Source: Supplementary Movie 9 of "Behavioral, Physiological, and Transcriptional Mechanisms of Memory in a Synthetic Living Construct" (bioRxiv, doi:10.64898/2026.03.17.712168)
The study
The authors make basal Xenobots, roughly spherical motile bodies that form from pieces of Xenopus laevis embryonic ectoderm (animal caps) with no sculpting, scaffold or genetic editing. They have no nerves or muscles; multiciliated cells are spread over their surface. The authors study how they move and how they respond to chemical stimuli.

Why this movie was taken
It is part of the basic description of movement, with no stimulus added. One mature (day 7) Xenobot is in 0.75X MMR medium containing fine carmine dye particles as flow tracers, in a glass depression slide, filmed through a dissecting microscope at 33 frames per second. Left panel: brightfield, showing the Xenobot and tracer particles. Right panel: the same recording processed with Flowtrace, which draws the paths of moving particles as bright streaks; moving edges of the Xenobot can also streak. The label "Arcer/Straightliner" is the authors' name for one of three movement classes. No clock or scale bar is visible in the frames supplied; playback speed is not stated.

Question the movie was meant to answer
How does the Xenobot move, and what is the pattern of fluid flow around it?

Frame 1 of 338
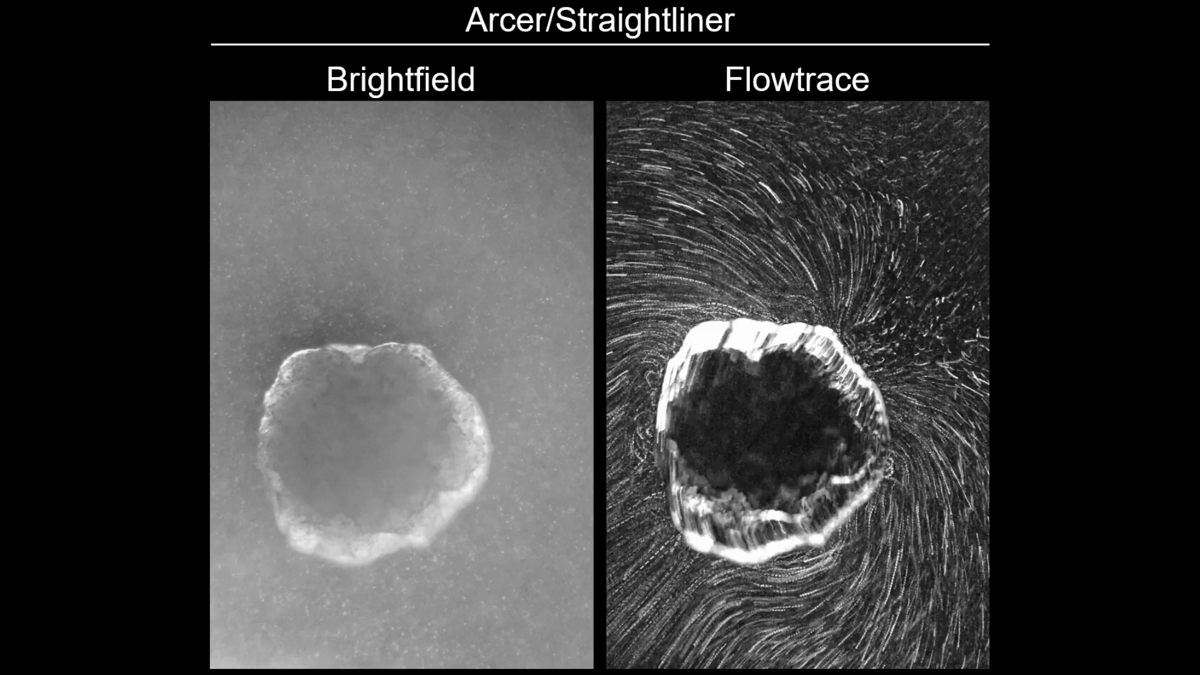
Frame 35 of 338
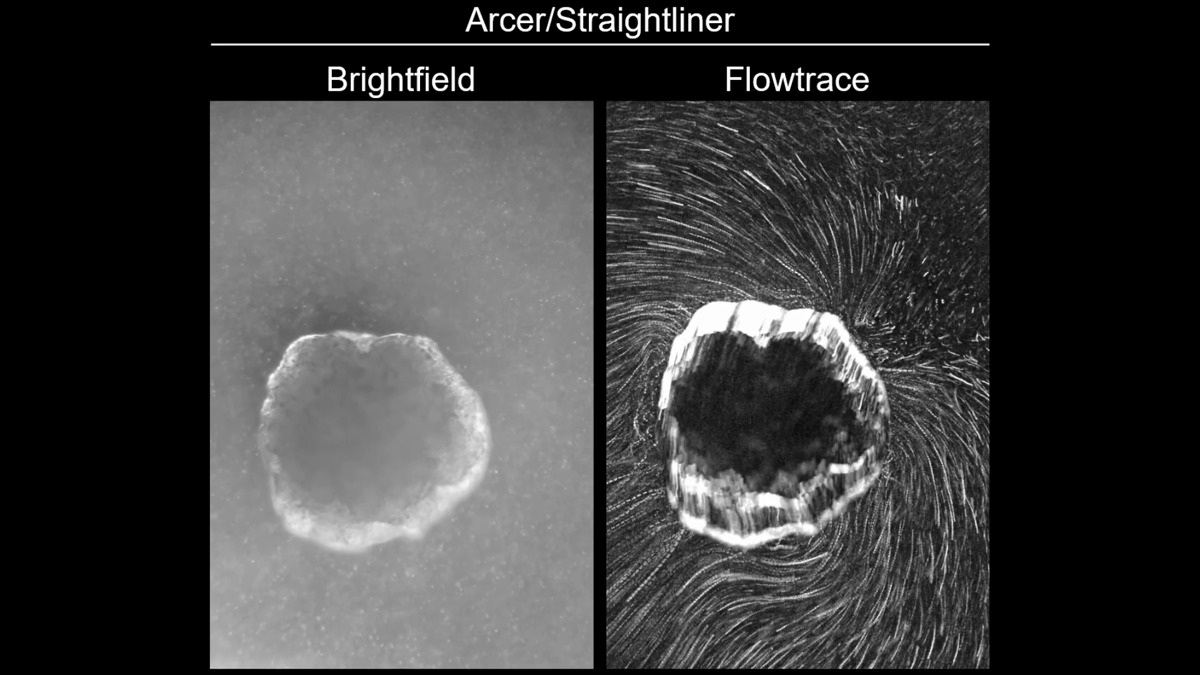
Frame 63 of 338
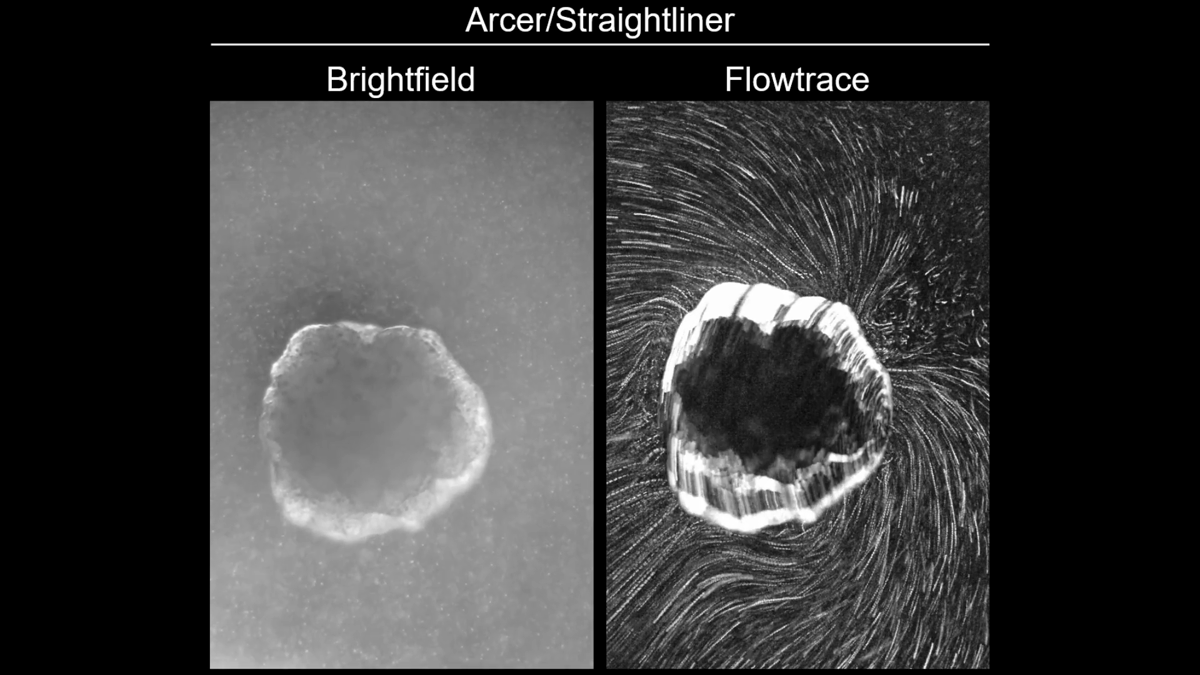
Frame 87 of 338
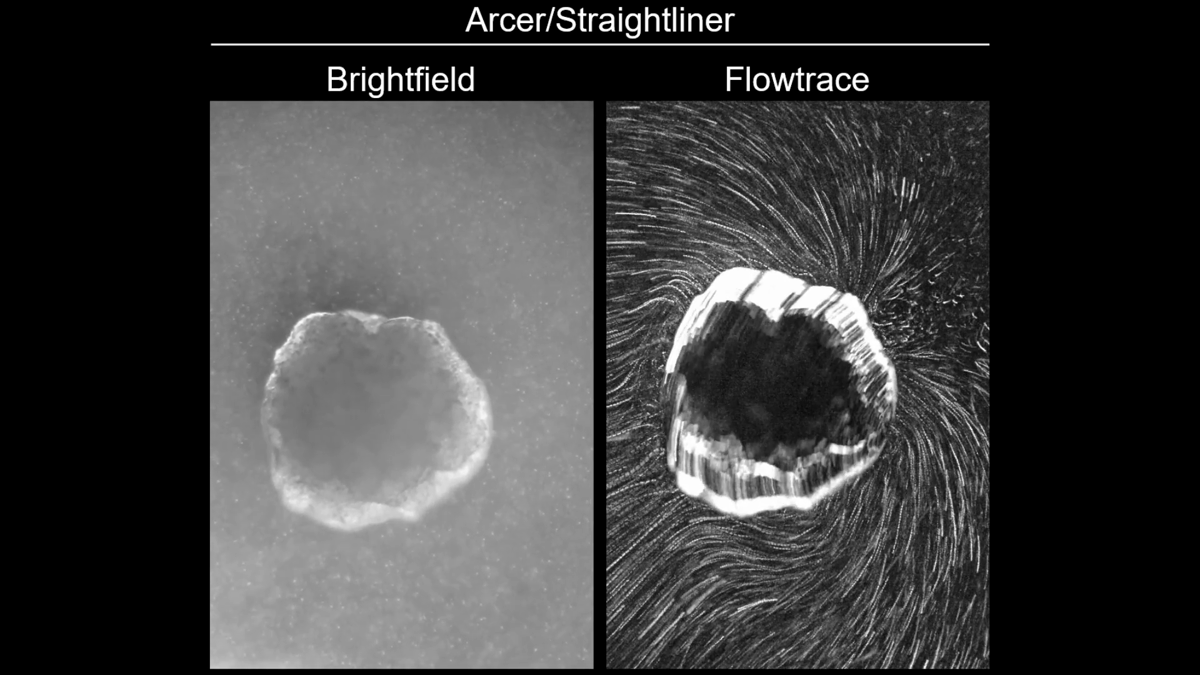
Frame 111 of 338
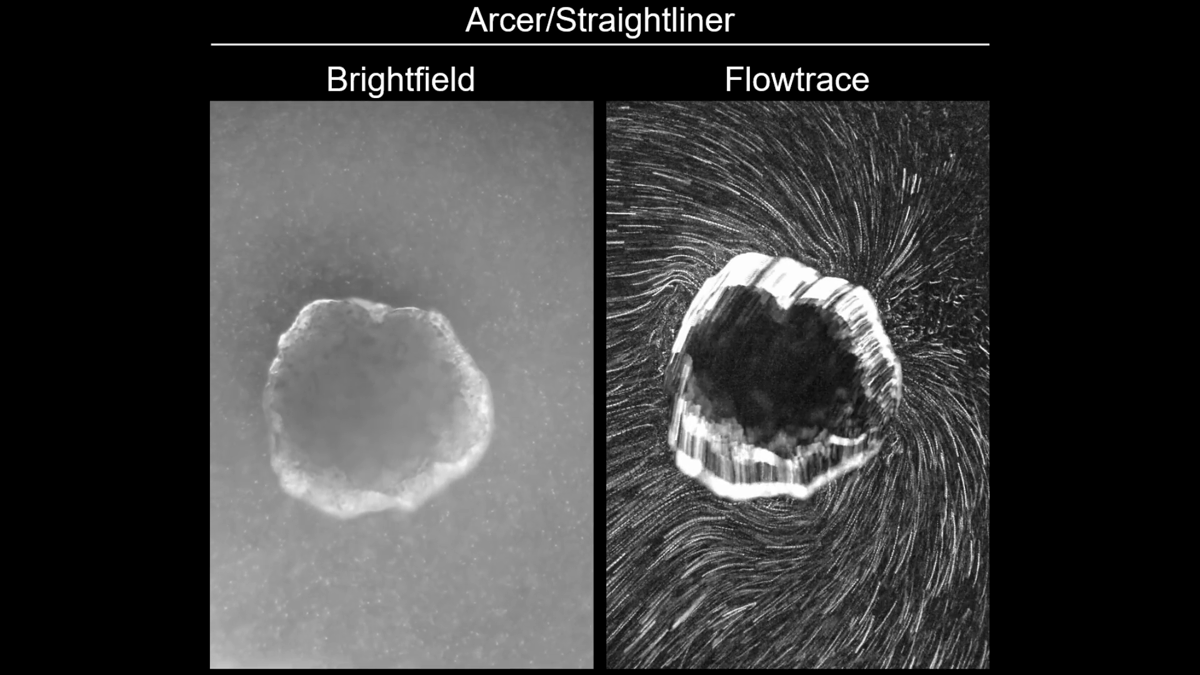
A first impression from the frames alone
The most obvious surface streams seem to run the wrong way to produce the observed clockwise turn. The earlier notes call the drive lopsided but do not check its sign. Brightfield tracking in the notes has fluid running rearward along the inner flank and then behind the body toward the outer side, which is a clockwise circulation. In viscous flow a torque-free body driven by surface slip rotates opposite to its mean slip, so these two streams should turn the Xenobot counterclockwise, away from the inner side. It turns clockwise by 35-38 degrees. Only the front stream, swept toward the outer flank, has the helpful sign. Inference: the front cilia dominate the torque, or the turning torque comes from surfaces outside this plane or from the glass. The simple 'stronger oar on the outer side' picture is not visible here.

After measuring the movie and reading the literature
Surface streams do match the Xenobot's turn
The streams on the inner flank and rear of this ball of frog skin do run the wrong way for its clockwise turn, but stronger opposite streams on its front and outer flank outweigh them once its own motion is subtracted, so in the plane filmed there is no paradox.

Not tested: cilia were not blocked, no other depth was filmed, and tracers within 8 px of the outline were too few. The cause of the turn is therefore inferred. One measurement is weak: in the nearest usable band (14-22 px) net slip opposes the turn in only 7 of 9 one-second blocks.

A ciliated ball in viscous fluid carries no net torque, so it should turn against the average direction in which its cilia sweep fluid past its own surface. The first reader saw clockwise streams on the inner flank and rear of a Xenobot that turns clockwise, and inferred a conflict.

Both streams are real. I tracked the outline and about 12,600 tracer tracks. Lab-frame flow is clockwise on the inner flank (+0.63 px/frame) and rear (+0.85), and counterclockwise at the front (-0.70) and along the outer flank (-0.57). Each sign holds in 9 of 9 blocks. The reader credited only the front. The outer stream is plain in the paper's own PIV map, Fig. 2D iii.

Around the outline these streams nearly cancel: +0.052 px/frame (95% CI 0.032-0.076), against sector speeds of 0.6-0.7. Near-cancellation is expected without net torque, so lab-frame streams cannot show which side wins. Relative to the moving, turning body, outer flank (-1.20) and front (-0.99) exceed inner flank (+0.69) and rear (+0.57). Net slip is -0.232, counterclockwise, in 9 of 9 blocks at 14-40 px. That meets the reader's refutation test in this plane.

Part of this is built in, because the measured rotation is subtracted. The independent fact is that lab circulation averages only 0.22 of Omega*r. The close match to Omega*R (0.225) should not be pressed: at the measured radius slip is about 78% of the turn.

PIV without particle linking agrees and synthetic circulation is recovered within 0.007 px/frame. One spinner and one rotator also have opposing slip, in 16 of 16 and 21 of 21 blocks. The spinner's lab circulation is near zero (0.04 of Omega*r); the rotator's is not (-0.30), which leaves room for surfaces out of plane or the glass.

The nearest paper opened, on Volvox, already applies this physics; Anthrobot work links uneven ciliation to circular movement. The source paper plots the flow but, in the figures and passages examined, does not total its turning effect. Only a slip budget for three Xenobots is left as new. The verdict: two real streams, one left out, and a frame-of-reference error; no paradox.

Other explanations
1. Turning torque comes mainly from surfaces outside this plane or from the glass (first reader). Against: in-plane slip already has the right sign in 9 of 9 blocks at 14-40 px and about the right size. For: the residual lab circulations (+0.22 of Omega*r arcer, -0.30 rotator) and the weak 14-22 px band. Not tested directly. 0.2.

2. Front cilia alone dominate. Against: the outer flank contributes more to the slip integral (-0.30) than the front (-0.25). 0.07.

3. Tracking bias fakes the balance. Against: PIV agrees, synthetic recovery is accurate, and a uniform drift cancels around the outline. 0.03.

4. Coincidence in one specimen. Against: 3 of 3 Xenobots have opposing slip, though one per class is few. 0.05.

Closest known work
Nearest opened: PMC5070036 (passages), Volvox 'squirmers with swirl': imposes zero total torque and cites the Stone & Samuel 1996 relation between surface velocity and rotation. Same physics; differs in organism and axisymmetry.

PMC8187229 (passages): simulated multiciliated spheres; spin from the latitudinal component of the metachronal wave. Model, not Xenobots.

PMC10811512 (passages): Anthrobots; 88% of circular movers in the polarised-cilia cluster, about 85% of linear movers in another. No flow-torque accounting in the passages read.

PMC12015265 (passages): same lab's basal Xenobots, rotational versus linear/arcing motion; no flow-torque analysis in the passages read.

What is left as new: only a slip budget for three Xenobots, an application of known physics.

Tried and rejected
The 3-8 px band was unusable (25 samples) and 8-14 px has empty sectors in the arcer. The Flowtrace panel was not used for sign because streaks have no direction. PIV Movie 10 was viewed, not quantified. Far-field drift was not corrected, since uniform drift cancels in the outline mean. My earlier emphasis on the 3% match between slip and Omega*R was withdrawn, since at the measured radius it is about 78%. Stone & Samuel's original paper was not opened.

